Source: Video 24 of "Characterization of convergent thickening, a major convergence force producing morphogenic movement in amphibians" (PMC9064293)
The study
The authors examine the tissue movements and forces that act in the marginal zone, the ring of tissue around the blastopore of the Xenopus laevis gastrula. They isolate pieces of it in culture, away from the rest of the embryo, and film how they behave.

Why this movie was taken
It is an example of a dorsal 180° sandwich explant, the type also used for force measurements. Two dorsal halves of the marginal zone, cut from early embryos, are pressed together inner face to inner face and allowed to heal. Each includes involuting marginal zone (IMZ) and non-involuting marginal zone (NIMZ). In similar explants in the paper the IMZ is the lower, generally less pigmented part; the orientation here is not stated. No injection or treatment is mentioned, so it is probably an untreated control. Single greyscale view, no fluorescent marker mentioned. Filming starts 2.2 h after the onset of gastrulation, 3 min per frame, 13.4 h in total; the file appears to repeat each frame about twice. Scale bar 1 mm (white bar, top).

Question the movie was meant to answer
How does the shape of an isolated dorsal explant change over time, and do its regions behave differently?

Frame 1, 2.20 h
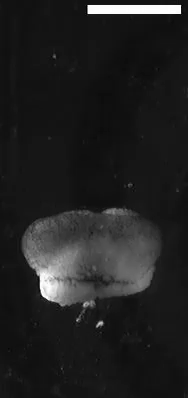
The explant isolates the dorsal marginal zone, whose cells help close the blastopore and build the body axis. Its IMZ normally rolls inside to form mainly notochord and somites, while its NIMZ stays outside and contributes posterior neural tissue. In other work, deep cells of both regions intercalate mediolaterally, narrowing and lengthening the tissue (convergent extension). The IMZ can also narrow by thickening radially (convergent thickening). Pressing two dorsal halves together removes the rest of the embryo, so any shape change must come from forces the explant makes itself, and comparing regions can show whether IMZ and NIMZ use different movements or timing.

At 2.2 h the tissue is still short and broad, about 1.5 mm wide and 1 mm tall, with no elongated axis yet. The wider, more pigmented upper part is probably NIMZ and animal-side ectoderm, and the paler, yolk-rich lower part probably contains the IMZ. A dark line nearly 1 mm long crosses this pale part, most likely bottle cells whose constricted apices concentrate pigment along the blastopore groove; pale tissue beyond it may be vegetal endoderm. A healing crease is an alternative. The pale region is already narrower than the pigmented one, but one frame cannot separate early convergence from the way the tissue was cut.

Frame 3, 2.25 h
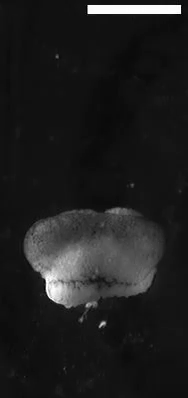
The pale, probably IMZ-containing part may already be converging. After allowing for a small drift of the whole field, its flanks have moved inward, one more than the other, so this region is about 0.05 mm narrower, while the pigmented part keeps its width. One end of the dark line moves in with the flank, as expected if the tissue is being drawn together across its width. The explant has hardly lengthened; only the pale edge sits very slightly farther out. Narrowing with little extension would suit convergent thickening, in which cells are probably leaving the superficial or shallow layers and packing deeper, but thickness cannot be seen from this view.

The change comes in a single 3 min step, which is fast for convergence. Retraction of the cut edges, or the explant tilting as it settles, could produce the same asymmetric shift. Sustained, symmetric narrowing would favour active convergence.

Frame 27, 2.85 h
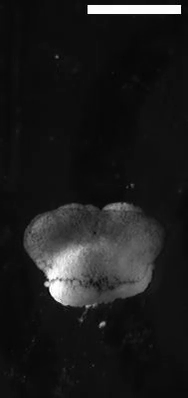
The probable IMZ keeps narrowing, now gradually and from both flanks. It loses roughly another 0.05 to 0.08 mm across its width in 36 min, while the pigmented part stays about 1.5 mm wide. Sustained inward movement favours active convergence, though the much slower pace suggests that the earlier 3 min step was largely settling or recoil.

The pale end does not advance, so its narrowing still fits convergent thickening better than extension, but its ragged edge rounds and smooths, and the step at the flank becomes a taper. Healing and surface tension could therefore contribute.

The small gain in length, about 0.06 mm, comes at the pigmented end, where two lobes bulge beside a deepening midline notch. The pigmented surface behind them stretches lengthwise by 10 to 20% without narrowing, so this is probably superficial spreading and rounding up rather than convergent extension of the NIMZ.

In the middle of the dark line, compact pigment loosens into a broader, speckled patch, as if bottle cell apices were beginning to respread, which favours bottle cells over a simple crease. In roughly the last 10 min its centre also moves about 0.03 mm toward the pale edge while the IMZ surface behind it stays put. This may be the respreading itself, or a first push from the midline IMZ. A rounded cell or small clump emerges at one end of the line, probably shed.

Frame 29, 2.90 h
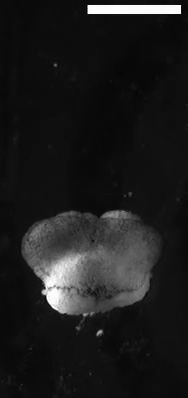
The explant does not visibly change shape in this 3 min step. The tissue moves about 0.1 mm in one jump, but the debris around it makes nearly the same jump, so the dish or stage shifted and the cells did not migrate. Once that is allowed for, the probable IMZ and the pigmented region keep their widths, the notch between the ectodermal lobes is no deeper, and the rounded cell or clump still clings to the end of the dark line.

This stillness fits slow convergence. At the average rate of the preceding 36 min, the probable IMZ would narrow by only about 5 µm here, too little to resolve, so the interval cannot show whether cells paused or kept rearranging. It also strengthens the view that the much larger early step was mostly settling or recoil. The speckled pigment patch remains but does not clearly spread further, leaving bottle cell respreading likely but unproven.

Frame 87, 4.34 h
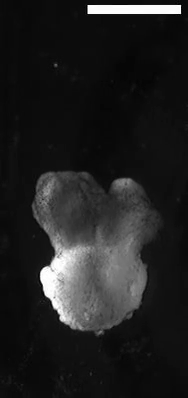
The explant has now switched to clear convergent extension. After little change until about 3.15 h, it lengthens steadily from 1.1 to 1.7 mm. A neck of about 0.9 mm forms near the pigmented/pale border, where the tissue was about 1.15 mm wide. Both ends move outward, so probably both IMZ and NIMZ extend. Deep cells are probably intercalating mediolaterally, which revises the earlier reading of convergent thickening alone, though thickening may continue unseen.

The central pigment patch disperses and reaches the pale margin by about 3.6 h, leaving short dark segments at the flanks. This strongly supports bottle cells respreading as the midline IMZ pushes outward. The pale, probably endodermal cells beyond them are displaced into a scalloped rim and lateral bulges, which keep that end about 1.15 mm wide despite the neck. The pale end slows after 3.9 h while the pigmented end keeps advancing, its lobes elongating and the notch deepening, so ectodermal rounding alone no longer explains this end.

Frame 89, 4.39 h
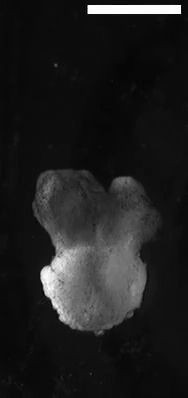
The explant keeps extending, and in this 3 min step the visible gain is all at the pigmented end. Both lobe tips advance about 0.02 mm while the surrounding debris stays still. This is close to the average pace since 3.15 h, roughly 0.5 mm per hour, so extension is probably continuous, driven by cells intercalating a little at a time.

The pigmented/pale border and the pale end hold their positions, so the added length lies within the pigmented half. That fits ongoing NIMZ extension pushing the ectoderm ahead of it, though the lobes could also be lengthening or tilting by themselves. The floor of the notch barely moves.

The neck does not measurably narrow, but the convergence expected in 3 min would be only about a pixel or two. The stationary pale end agrees with its earlier slowing, but cannot show that IMZ intercalation has stopped. The pale tissue dims abruptly without changing shape, probably from lighting rather than pigment redistribution.

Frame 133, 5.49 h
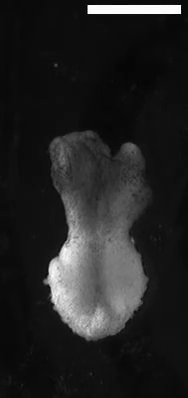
Convergent extension continues steadily, and the pigmented half, with its probable NIMZ, now makes the stronger contribution. The explant lengthens from about 1.7 to 2.25 mm in 1.1 h, close to its earlier pace. Its neck narrows from 0.9 to 0.65 mm and becomes a longer shaft, mostly on the pigmented side of the border, as expected if deep cells are intercalating mediolaterally there. The notch floor travels outward about as far as the lobe tips, roughly 0.4 mm, so the tissue behind is pushing the ectoderm; this argues against the lobes simply lengthening.

The pale region also lengthens by about 0.2 mm but stays about 1.1 mm across. Extending axial tissue there is probably still flanked by poorly converging cells. A darker midline stripe sharpens between paler flanks, ending at a pale, cobbled patch that emerges near the tip. The stripe could reflect underlying notochord formation, but a shaded groove is equally plausible without a tissue marker.

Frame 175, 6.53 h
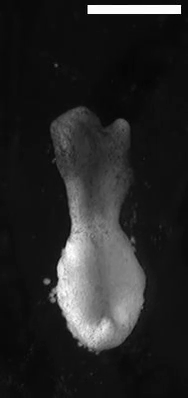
Convergent extension now involves nearly the whole explant, including the pale flanks that had converged poorly. The pale, probable IMZ-containing region narrows gradually from about 1.07 to 0.94 mm, and its flank pulls away from a stationary shed cell while a lateral bulge flattens into the outline. The neck narrows from 0.65 to 0.5 mm. The pigmented end narrows too, from about 1.1 to 0.86 mm, though rounding of its flank bulge may contribute.

Length rises from 2.25 to about 2.63 mm, slightly slower than before. Measured from the pigment border, both halves gain roughly 0.2 mm, so the pigmented half no longer clearly dominates. Its tips advance steadily, while the pale tip slows after about 6.0 h. The notch floor moves farther than the lobe tips, making the notch shallower, as expected if intercalating NIMZ pushes the ectoderm from behind.

The midline stripe lengthens as the cobbled patch moves outward with the tip. This fits axial tissue extending beneath, but still does not identify notochord.

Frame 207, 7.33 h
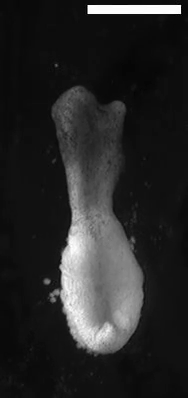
Convergent extension continues but is slowing. The explant lengthens from about 2.63 to 2.88 mm in 0.8 h, roughly 0.3 mm per hour against 0.5 mm per hour earlier. The neck narrows from 0.5 to 0.44 mm, the pale region from 0.94 to 0.89 mm and the pigmented end from 0.86 to 0.80 mm, with the pale flank withdrawing from another clump of shed cells. Surface flecks on the neck and on the adjoining pale tissue spread about 15% apart lengthwise while closing in sideways by 10 to 17%. Lengthening and narrowing therefore nearly balance, so most convergence is probably still channelled into extension rather than thickening, though depth remains unseen.

Both halves contribute about equally, roughly 0.12 mm each, although the pigment border is diffuse. The pale tip barely advances and is almost still after about 7.0 h, but flecks at the border move about 0.1 mm toward the pigmented end. The probable IMZ is therefore still extending, with its yolky tip nearly stationary and its gain carrying the NIMZ outward. The pigmented lobe tips and notch floor move outward steadily and together, driven by this push plus the NIMZ's own extension.

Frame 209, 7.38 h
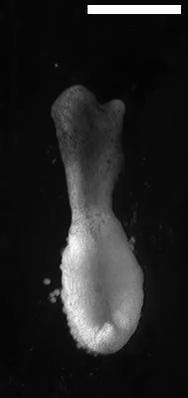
The explant probably continues its slow convergent extension, but little is visible in this 3 min step. The pigmented lobe tips advance by about 0.01 mm while the shed cells and debris stay in place. This is near the limit of what can be resolved, but it is close to the 0.015 mm expected at the recent pace of 0.3 mm per hour. The movement is again at the pigmented end, which fits intercalating NIMZ cells still pushing the ectoderm outward.

The pale, probable IMZ-containing end does not move and its flanks keep their width, in keeping with its near-stop after about 7.0 h. The cobbled patch also keeps its place at the end of the midline stripe. One step this short cannot show whether IMZ cells have stopped intercalating. The midline stripe looks broader and softer, but the tissue and background dim together, so lighting is a likelier cause than cells rearranging along the axis.

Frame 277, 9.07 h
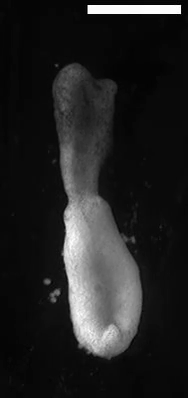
Convergent extension continues but keeps slowing, and the pale, probable IMZ-containing half now adds most of the length. The explant grows from about 2.88 to 3.17 mm in 1.7 h, and the advance of its lobe tips fades until they barely move by 9.0 h.

A pigmented bump on the flank just below the border moves about 0.14 mm toward the pigmented end, while the pale tip advances about 0.05 mm the other way. The pale half therefore gains roughly 0.2 mm, against under 0.1 mm for the pigmented half, so the lengthening IMZ now does most of the work of pushing the NIMZ outward.

The pale region converges from 0.89 to 0.78 mm and the neck from 0.42 to 0.33 mm, with an abrupt shoulder where they meet. Flecks along the pigmented neck spread about 14% apart lengthwise while closing in sideways by about 16%, so NIMZ convergence is still largely matched by local extension there and little thickening need be assumed. The pale tissue behind the shoulder stretches more, by nearly 30%. The notch nearly fills as tissue behind it advances.

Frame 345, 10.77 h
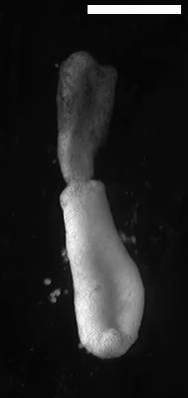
Convergent extension continues slowly, now almost entirely within the pale, probable IMZ-containing half. The explant lengthens from about 3.17 to 3.30 mm in 1.7 h. The lobe tips advance about 0.13 mm throughout, so the near-stop noted around 9.0 h was not the end of extension.

The pale shoulder and flank bump travel about 0.17 mm toward the pigmented end while the pale tip stays put. The pigmented half is carried along as a nearly rigid block: its surface flecks all move by about the same amount, from lobes to neck, so its NIMZ has almost stopped extending, and its visible length even shrinks slightly. Within the pale half, a small dark spot and the tissue beyond it hardly move, placing most extension between spot and shoulder, where the surface stretches about 15% lengthwise. That part narrows only slightly, from roughly 0.54 to 0.52 mm. Deep IMZ cells are probably still intercalating, but flattening or tissue turning into view could supply some of the gain.

The neck tightens to about 0.26 mm and the shoulder squares into an overhanging collar. Differing cell adhesion or tension across the IMZ/NIMZ border could probably produce this, or the advancing pale tissue may be piling up against, or overlapping, the shaft.

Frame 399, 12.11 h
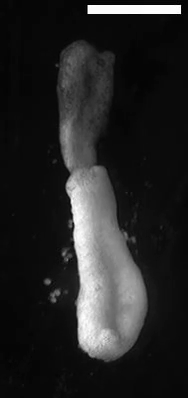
The probable IMZ is still converging and extending, and the slowing trend has levelled off: the explant grows from about 3.30 to 3.44 mm in 1.3 h, a rate of about 0.1 mm per hour. The collar moves steadily by about 0.15 mm, while the pale tip advances only about 0.03 mm the other way and the dark spot hardly moves. Extension therefore remains concentrated between spot and collar, where the tissue narrows from about 0.52 to 0.47 mm and becomes more parallel-sided. Deep IMZ cells are probably still intercalating there. That flank moves away from shed cells, but much of this is the whole shaft shifting sideways.

The pigmented half is again pushed along as an almost rigid block. Its flecks all advance about 0.11 mm, from lobes to neck, and its neck hardly narrows, which suggests that NIMZ convergent extension has nearly ended. The collar advances about 0.04 mm farther than the neck it surrounds, and this difference is confined to the border. The half therefore looks shorter because tissue is lost from view at the collar, which fits overlap or tucking in there better than compression or tilting of the whole half.

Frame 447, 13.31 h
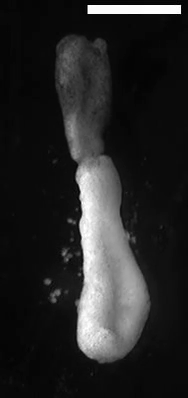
The probable IMZ is still converging and extending more than 11 h into filming, but much of its push no longer lengthens the explant. The pale half gains about 0.13 mm in 1.2 h, almost all by moving the collar steadily toward the pigmented end, while its own tip barely advances. Its shaft narrows from about 0.47 to 0.42 mm, so deep IMZ cells are probably still intercalating there. The broad, yolky end stays about 0.75 mm across and probably contains tissue that converges little.

The pigmented lobe tips advance only about 0.05 mm, so the pigmented half shortens in view from about 1.35 to 1.28 mm, and total length reaches only about 3.51 mm. This revises the levelling-off seen earlier: overall growth drops to about 0.06 mm per hour. The neck does not narrow, consistent with NIMZ convergence having ended. Most of the shortening again lies at the border, where the collar outruns the adjoining neck by up to 0.05 mm, while the rest of the pigmented half keeps nearly its own length. This again suggests overlap or tucking in at the collar. The pigmented part also swings as the collar shifts sideways, but tilting would have shortened the lobes too.

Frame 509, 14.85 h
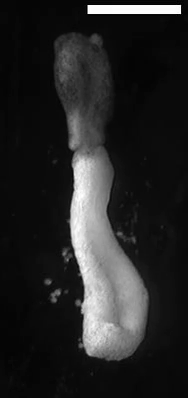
The probable IMZ is still converging, but its extension now goes into bending the axis and pushing the border. The explant's end-to-end length stays near 3.5 mm over 1.5 h. The pale shaft narrows from about 0.42 to 0.38 mm and bows sideways by roughly 0.1 mm, more visibly after about 14.1 h. Its scalloped outer flank becomes smooth and convex while the opposite flank kinks inward, so length along the curve grows more than the straight gain of about 0.06 mm; the shaft surface stretches about 11%. One side may be extending more than the other, or the shaft may be buckling against resistance; shape cannot separate these.

The broad, yolky end narrows from about 0.78 to 0.69 mm, pulling away from shed cells, which weakens my earlier view that it converges little, though rotation could contribute.

The collar advances about 0.09 mm but the pigmented tips only 0.02 mm, so the pigmented half shortens again, to about 1.23 mm. The neck itself now shortens by about 9% next to the collar and swells slightly on one side there, while the lobes keep their length. This fits the NIMZ being compressed by a still-active IMZ, in addition to any overlap at the border.

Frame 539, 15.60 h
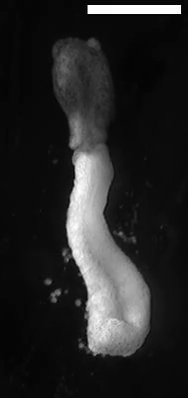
The explant ends the movie bending rather than elongating: its end-to-end length falls fairly steadily from about 3.50 to 3.39 mm as both ends draw inward. The pale shaft bows another 0.05 mm sideways while the yolky end swings the opposite way, deepening an S-shape, so length along the pale half stays nearly constant. The shaft remains about 0.39 mm wide and the yolky end narrows only slightly, so convergence has probably almost ended, at least in this view. Unequal extension of the two flanks, or relaxation of stress stored between tissues, could bend it.

The collar creeps forward only about 0.02 mm, yet the pigmented tips draw back about 0.06 mm and that half shortens from roughly 1.23 to 1.16 mm, widening slightly. The shortening is spread through the half but strongest in the neck, about 9% against 4% toward the lobes. IMZ pushing alone no longer explains it, since the collar has nearly stopped; NIMZ and ectoderm may be rounding up or contracting, or tilting out of the plane.

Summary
The explant behaves as a self-driven axis: with the rest of the embryo removed, its dorsal tissue narrows and lengthens by its own forces, probably because deep cells intercalate mediolaterally. From 2.2 to about 3.15 h the probable IMZ narrowed slightly with little lengthening. This fits convergent thickening, although healing and settling contributed and depth was not visible. Extension then began, at about 0.5 mm per hour, while the dark line, probably bottle cell pigment, dispersed. By 4.34 h the pale midline surface had stretched by 40 to 50% and narrowed by about a quarter with nearly constant area, as convergent extension requires. Length rose from about 1.1 mm to 1.7 mm at 4.34 h and 2.9 mm at 7.33 h, with both halves extending and a neck forming near their border. The pigmented half, with the probable NIMZ, gained under 0.1 mm more by about 9 h and then stopped. The pale half kept converging and extending, carrying the pigmented half outward as a nearly rigid block, and the explant reached 3.3 mm by 10.77 h and about 3.5 mm by 13.3 h. From about 14 h the pale shaft bowed, and end-to-end length fell to about 3.4 mm by 15.6 h.

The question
The movie answers the shape question clearly: a short, broad explant (2.20 h) develops a neck (4.34 h), becomes a long, narrow axis (7.33 and 10.77 h) and ends bent (15.60 h). It also shows that the regions differ. The pigmented half lengthens from about 0.8 to 1.4 mm between 4.34 and 7.33 h, shows no net gain by 10.77 h, then shortens to about 1.2 mm. The pale half keeps lengthening, from about 0.9 to 1.5, 1.9 and finally 2.2 mm. Linking this to IMZ and NIMZ is only partly supported, because pigment is an imperfect boundary. Explants of this type do contain presumptive notochord, somite and neural tissue, and convergent thickening is reported to give way to convergent extension from the midgastrula (PMC5896886), but one unlabelled explant cannot itself show intercalation, thickening or force.

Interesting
First, the pale half forms an abrupt collar around the pigmented neck, from about 9 h and clear at 10.77 h. A similar collar forms in giant explants filmed in the same study, so it is not a peculiarity of this specimen. Between 10.8 and 13.3 h the collar outruns the neck inside it while the rest of the pigmented half keeps nearly its own length, so tissue is probably overlapped or tucked in at the border. The two tissues may differ in adhesion or tension. The collar is certain, its cause is not. Side views, sections and lineage-labelled IMZ would separate these.

Second, after about 13.3 h the pigmented neck itself shortens, by about 9% in 1.5 h and a similar amount by the end, and more than the lobes, even as the pale shaft bows and its convergence fades. Compression by the IMZ fits the first part; stored stress or ectodermal contraction could contribute later, when the collar has nearly stopped. Tilting is less likely, because the lobes shorten much less, but is not excluded. My confidence in a mechanical cause is moderate. Three-dimensional imaging, and cutting the explant at the border to look for recoil, would test it.

Third, the probable bottle cell pigment starts to loosen by about 2.85 h, before clear extension near 3.15 h, and is dispersed by about 3.6 h. Respreading could release a restraint on the IMZ or be part of the same early midline movement. It is probably not essential: in the same study a giant explant without bottle cells also narrows, extends and forms a collar. I am fairly confident of the timing but not of cause. Membrane-labelled bottle cells would show whether respreading is active, and matched explants with and without them whether it sets the onset of extension.

